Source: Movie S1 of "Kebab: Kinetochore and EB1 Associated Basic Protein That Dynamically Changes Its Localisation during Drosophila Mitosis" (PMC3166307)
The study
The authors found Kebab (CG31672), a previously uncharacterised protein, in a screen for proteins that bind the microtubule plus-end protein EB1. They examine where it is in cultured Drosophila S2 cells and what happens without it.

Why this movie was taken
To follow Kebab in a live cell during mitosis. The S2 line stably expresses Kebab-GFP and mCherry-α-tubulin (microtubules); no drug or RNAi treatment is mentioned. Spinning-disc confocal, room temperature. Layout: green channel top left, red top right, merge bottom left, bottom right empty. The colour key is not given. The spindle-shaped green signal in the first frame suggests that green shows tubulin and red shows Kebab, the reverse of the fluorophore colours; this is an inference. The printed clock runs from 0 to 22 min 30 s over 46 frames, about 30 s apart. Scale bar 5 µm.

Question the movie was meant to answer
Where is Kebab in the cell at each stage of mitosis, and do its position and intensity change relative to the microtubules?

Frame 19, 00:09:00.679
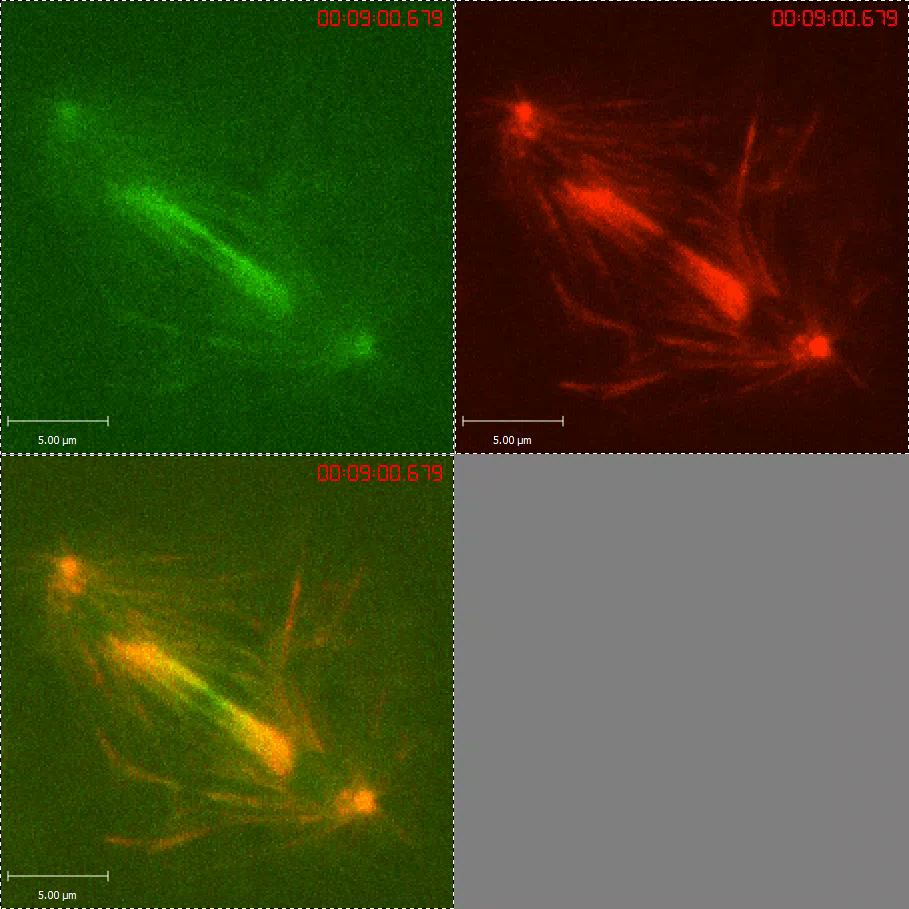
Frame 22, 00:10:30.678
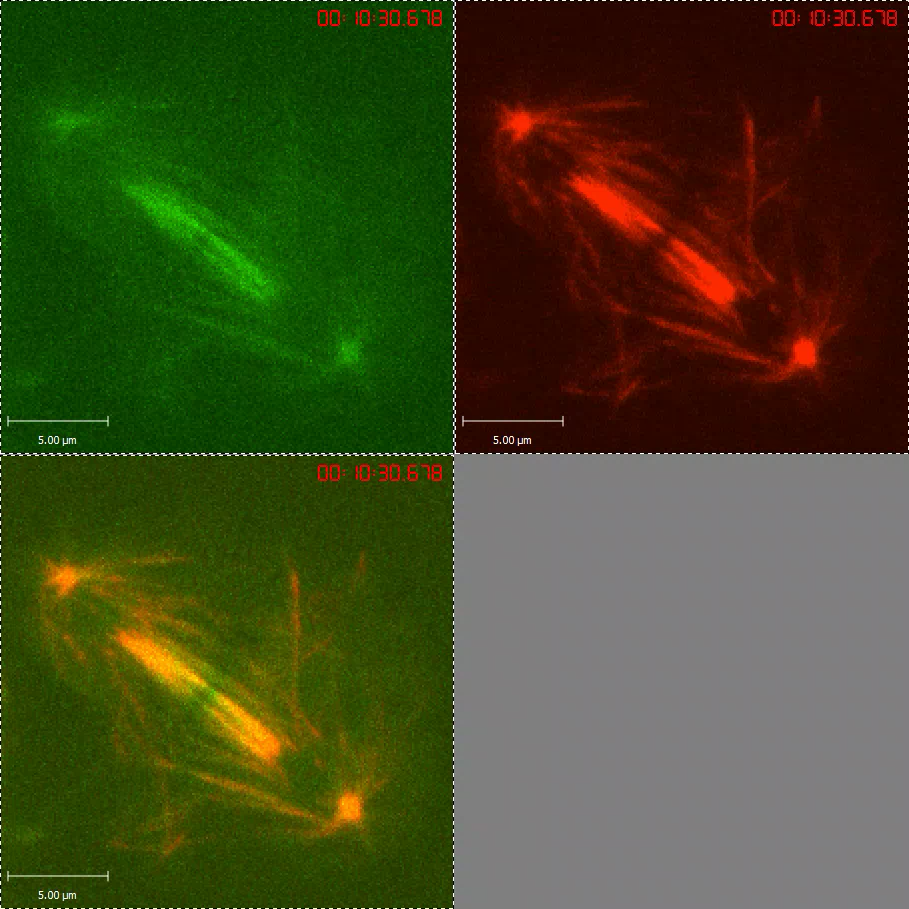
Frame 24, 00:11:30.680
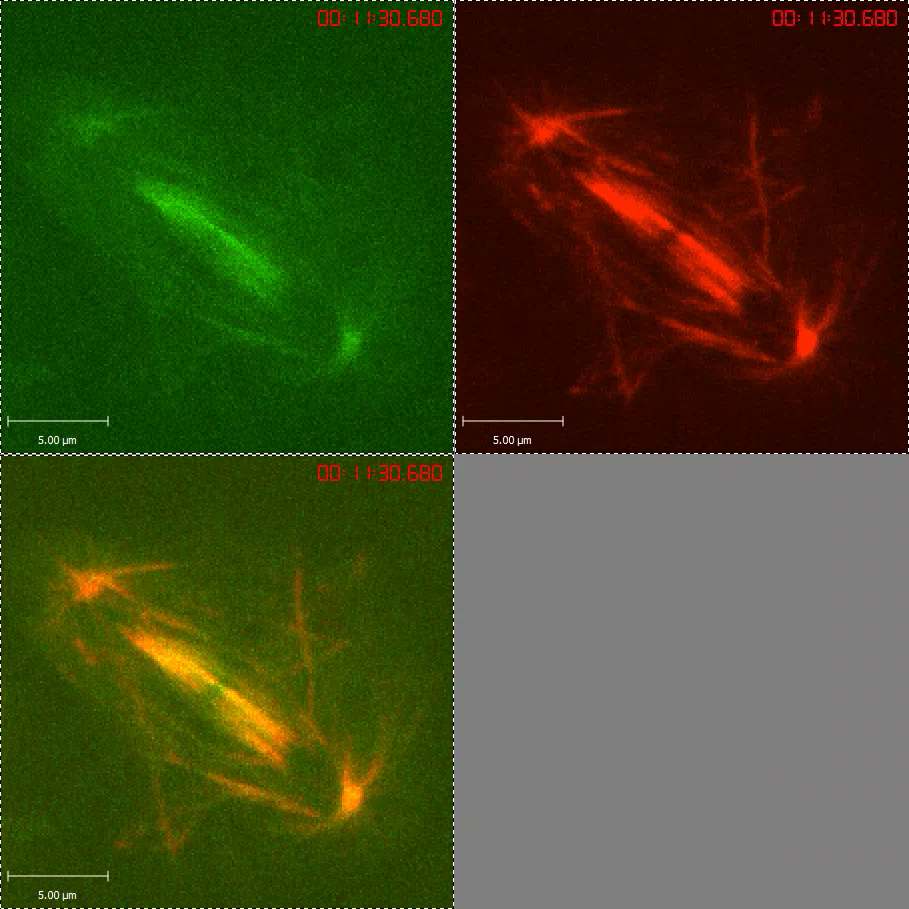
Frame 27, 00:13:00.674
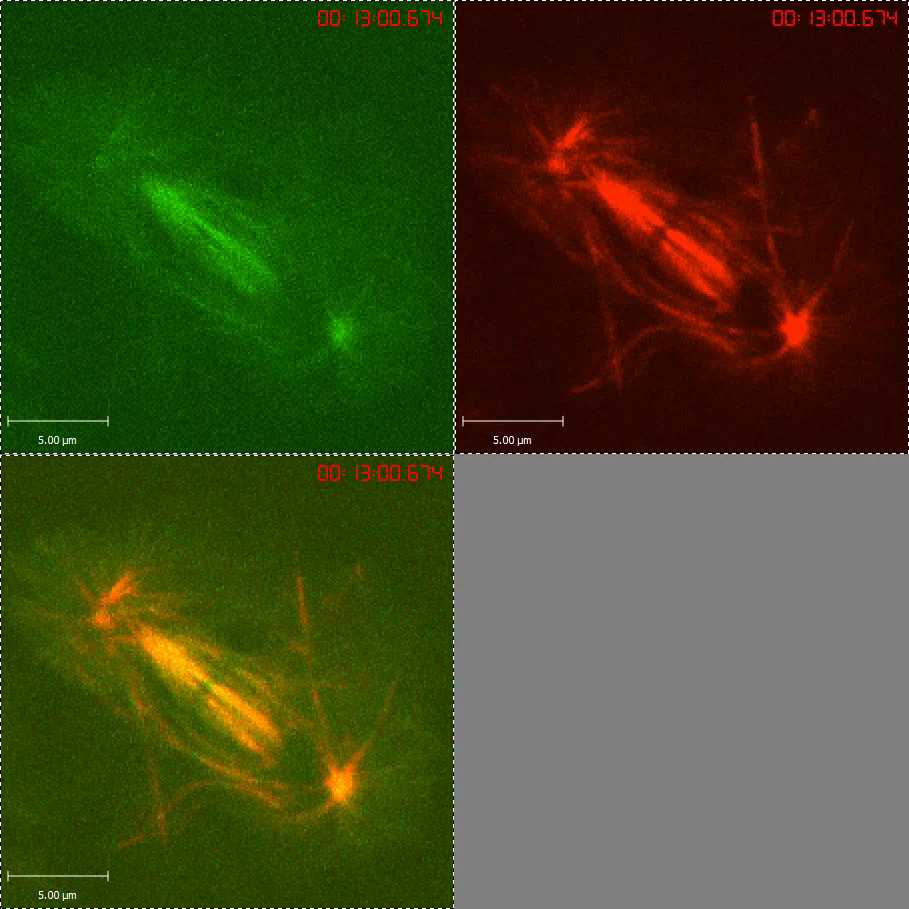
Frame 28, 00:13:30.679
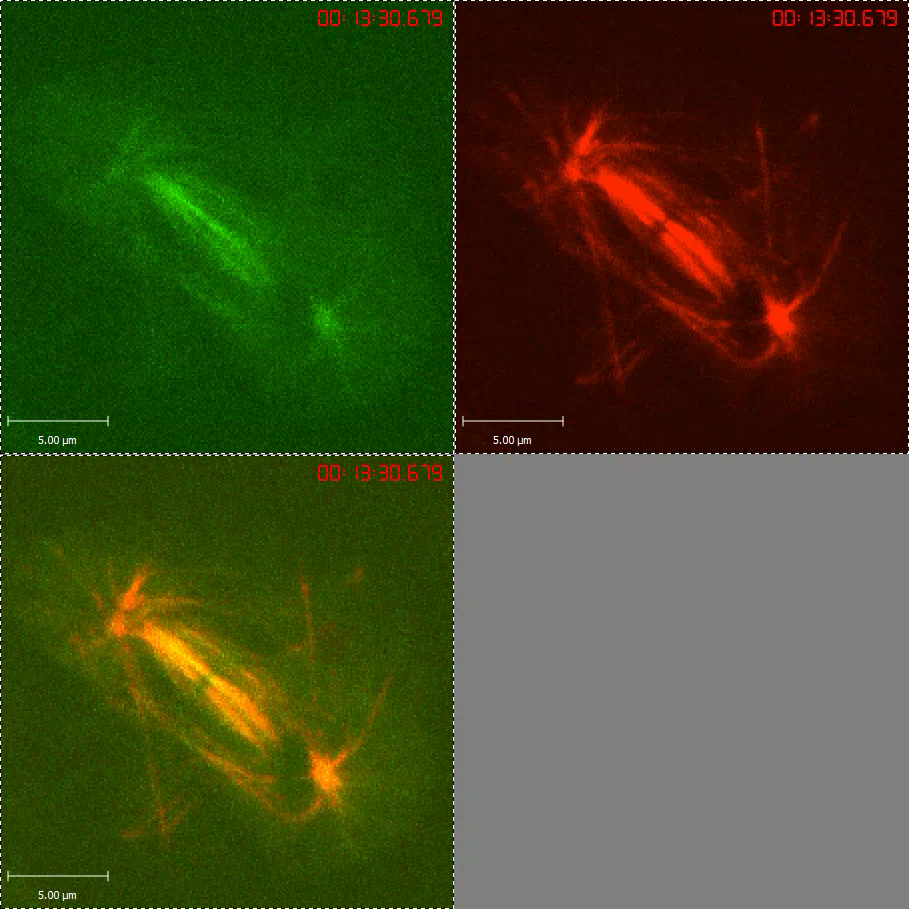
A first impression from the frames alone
Centrosomes leave the poles, run in to abut the central spindle, then partly back off while the cell keeps its length. Seen: centrosome separation falls from about 19 µm (frames 17-19) to about 7.2 µm (frame 34), with a fast step at frames 27-28, a slowdown at 29-30 and renewed speed at 31-32. It then recovers to about 9.5 µm by frames 43-46. The ends of the cell barely move. The reversal begins only once both foci touch the central bundle. Established: in late mitosis poles are normally held apart by cortical pulling and midzone pushing, and centrioles in mammalian cells can travel toward the bridge. Inference: outward pulling on the asters collapses and later returns, with the bundle acting as a compressed strut. Tilt may exaggerate part of the path, and Kebab-GFP overexpression may contribute.

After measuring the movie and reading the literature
Centrosomes move in toward the bridge between daughters
In one dividing fly cell, both centrosomes leave the far ends and settle against the microtubule bundle joining the two daughters, and at least one of them goes past a dark zone that is probably its re-forming nucleus.

The tests that would settle cause or generality cannot be run here: there is no second movie, no nuclear or centriole marker, no 3D data and no Kebab-GFP-free control. What follows is one cell.

Late in this division 2 of 2 centrosomes leave the poles and come to rest against the ends of the central spindle. Separation falls from 18.8 µm at frame 17 to 7.1 µm at frame 34 and recovers to about 9.5 µm, while the cell outline stays 22-23 µm long. Tilt alone would need about 68 degrees and 17 µm of depth; it is rejected as the main cause, although dimming of the upper-left focus suggests part of its path is out of plane.

Two details change the reader's account. First, the uneven closing is two arrivals, 1 to 2.5 min apart: the upper-left focus slows beside the bundle at frame 29 and merges at about 32, the lower-right merges at about 34. The recovery is sequential too, lower-right at frames 35-38 and upper-left at 39-42. Second, the lower-right focus passes a dark zone: 1.4-2.1 µm on its bridge side at frames 22-29, beside it at 30-32, 1.5-1.7 µm outward at 34-36. Against a neat swap, that zone later lies mainly to the side, and for the upper-left focus only the final order is clear. The zones are probably nuclei; similar zones coincide with DNA in a fixed cell.

The force is untested. Loss of astral pulling, pulling along the bundle and gliding on the nuclear envelope all fit. A rebounding strut is not supported: the bundle shortened before contact and the sides returned at different times. The foci appear to stay on the bundle ends, but the length measurement cannot confirm it after they merge.

An expression effect remains possible. A fixed S2 cell with a fragment scored as not binding microtubules has tubulin foci inside both nuclei, which weighs against it but is one static cell.

The source paper already plots the run-in (Fig 3B) and draws it with the centrosomes labelled (Fig 3C); the text passages read do not discuss it. The nearest opened result is centriole travel along the nuclear envelope toward the bridge in mammalian cells, with HeLa centrosomes moving in one before the other. What is left is speed, docking and a small sequential return in a fly cell: real, but modest.

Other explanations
1. Tilt or projection as the whole story, under 5%. Against: needs about 68 degrees and 17 µm of depth; cell outline unchanged. For: UL tubulin contrast falls from about 70 to 33-48 at frames 25-30, so part of its path may be out of plane.
2. Kebab-GFP expression artefact, about 12% as cause, more as contributor. For: Kebab signal brightens on these structures in this window; no control movie. Against: a fixed S2 cell with fragment 1-125, scored as not binding microtubules (Fig 4C), has tubulin foci on the inner side of both nuclei. That is 1 cell, static, with no centrosome marker. kebab RNAi (Fig 5) does not test overexpression.
3. Reader's mechanism (loss and return of outward aster pulling, bundle as strut): inward leg about 25%, rebound about 10%. No test possible here; sequential return counts against a single spring.
4. Mis-tracking, under 2%: two channels agree over 30 s steps.
5. The dark zone is a vacuole, not the nucleus: about 15%. Other vacuole-like holes exist in early frames; no DNA marker.
6. Flattening on ConA sets the path: possible, untested.

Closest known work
Nearest: PMC2893098 (opened; Jonsdottir 2010), live HeLa, MCF 10A and KP-7.7 cells. Same: centrioles leave the pole, often travel along the nuclear envelope toward the intercellular bridge or along spindle-axis microtubules, and may return. Differs: mammalian, over hours, mean speeds 0.13-0.35 µm/min (here up to about 1 µm per 30 s), often single separated centrioles. It cites Piel 2001 and Mack & Rattner 1993 (not opened).
PMC8933627 (opened): HeLa and zebrafish centrosomes reorient to the bridge; in HeLa both, one before the other; Rab11 and Pericentrin involved.
PMC6469034 (opened): S2 Patronin-GFP and Cherry-tubulin through telophase; the passages read do not describe run-in; its movie could not be viewed.
PMC6162459 and PMC8489027 (passages): no description of this event.
What is left as new: a fast version in one S2 cell, docking of foci on the central-spindle ends, and a small sequential return. The run-in itself is already plotted in the source Fig 3B-C.

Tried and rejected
Tilt as main cause: rejected by geometry and outline. Global change of force at frames 29-30: not needed, UL slows at the bundle while LR keeps going. Detachment from the bundle during recovery: not seen by eye; a check cannot test it, and its midzone reading at frame 43 is an outlier. Nuclear passage of UL: tested in checks, not resolved before frame 30, so the claim was narrowed to 1 of 2. 'Nucleus directly outward' at the end: holds for UL, but for LR the zone is mainly lateral by frames 37-46. Earlier '2.5 min apart' widened to 1-2.5 min. All ten searches used; none returned an S2 description, which does not show that none exists.

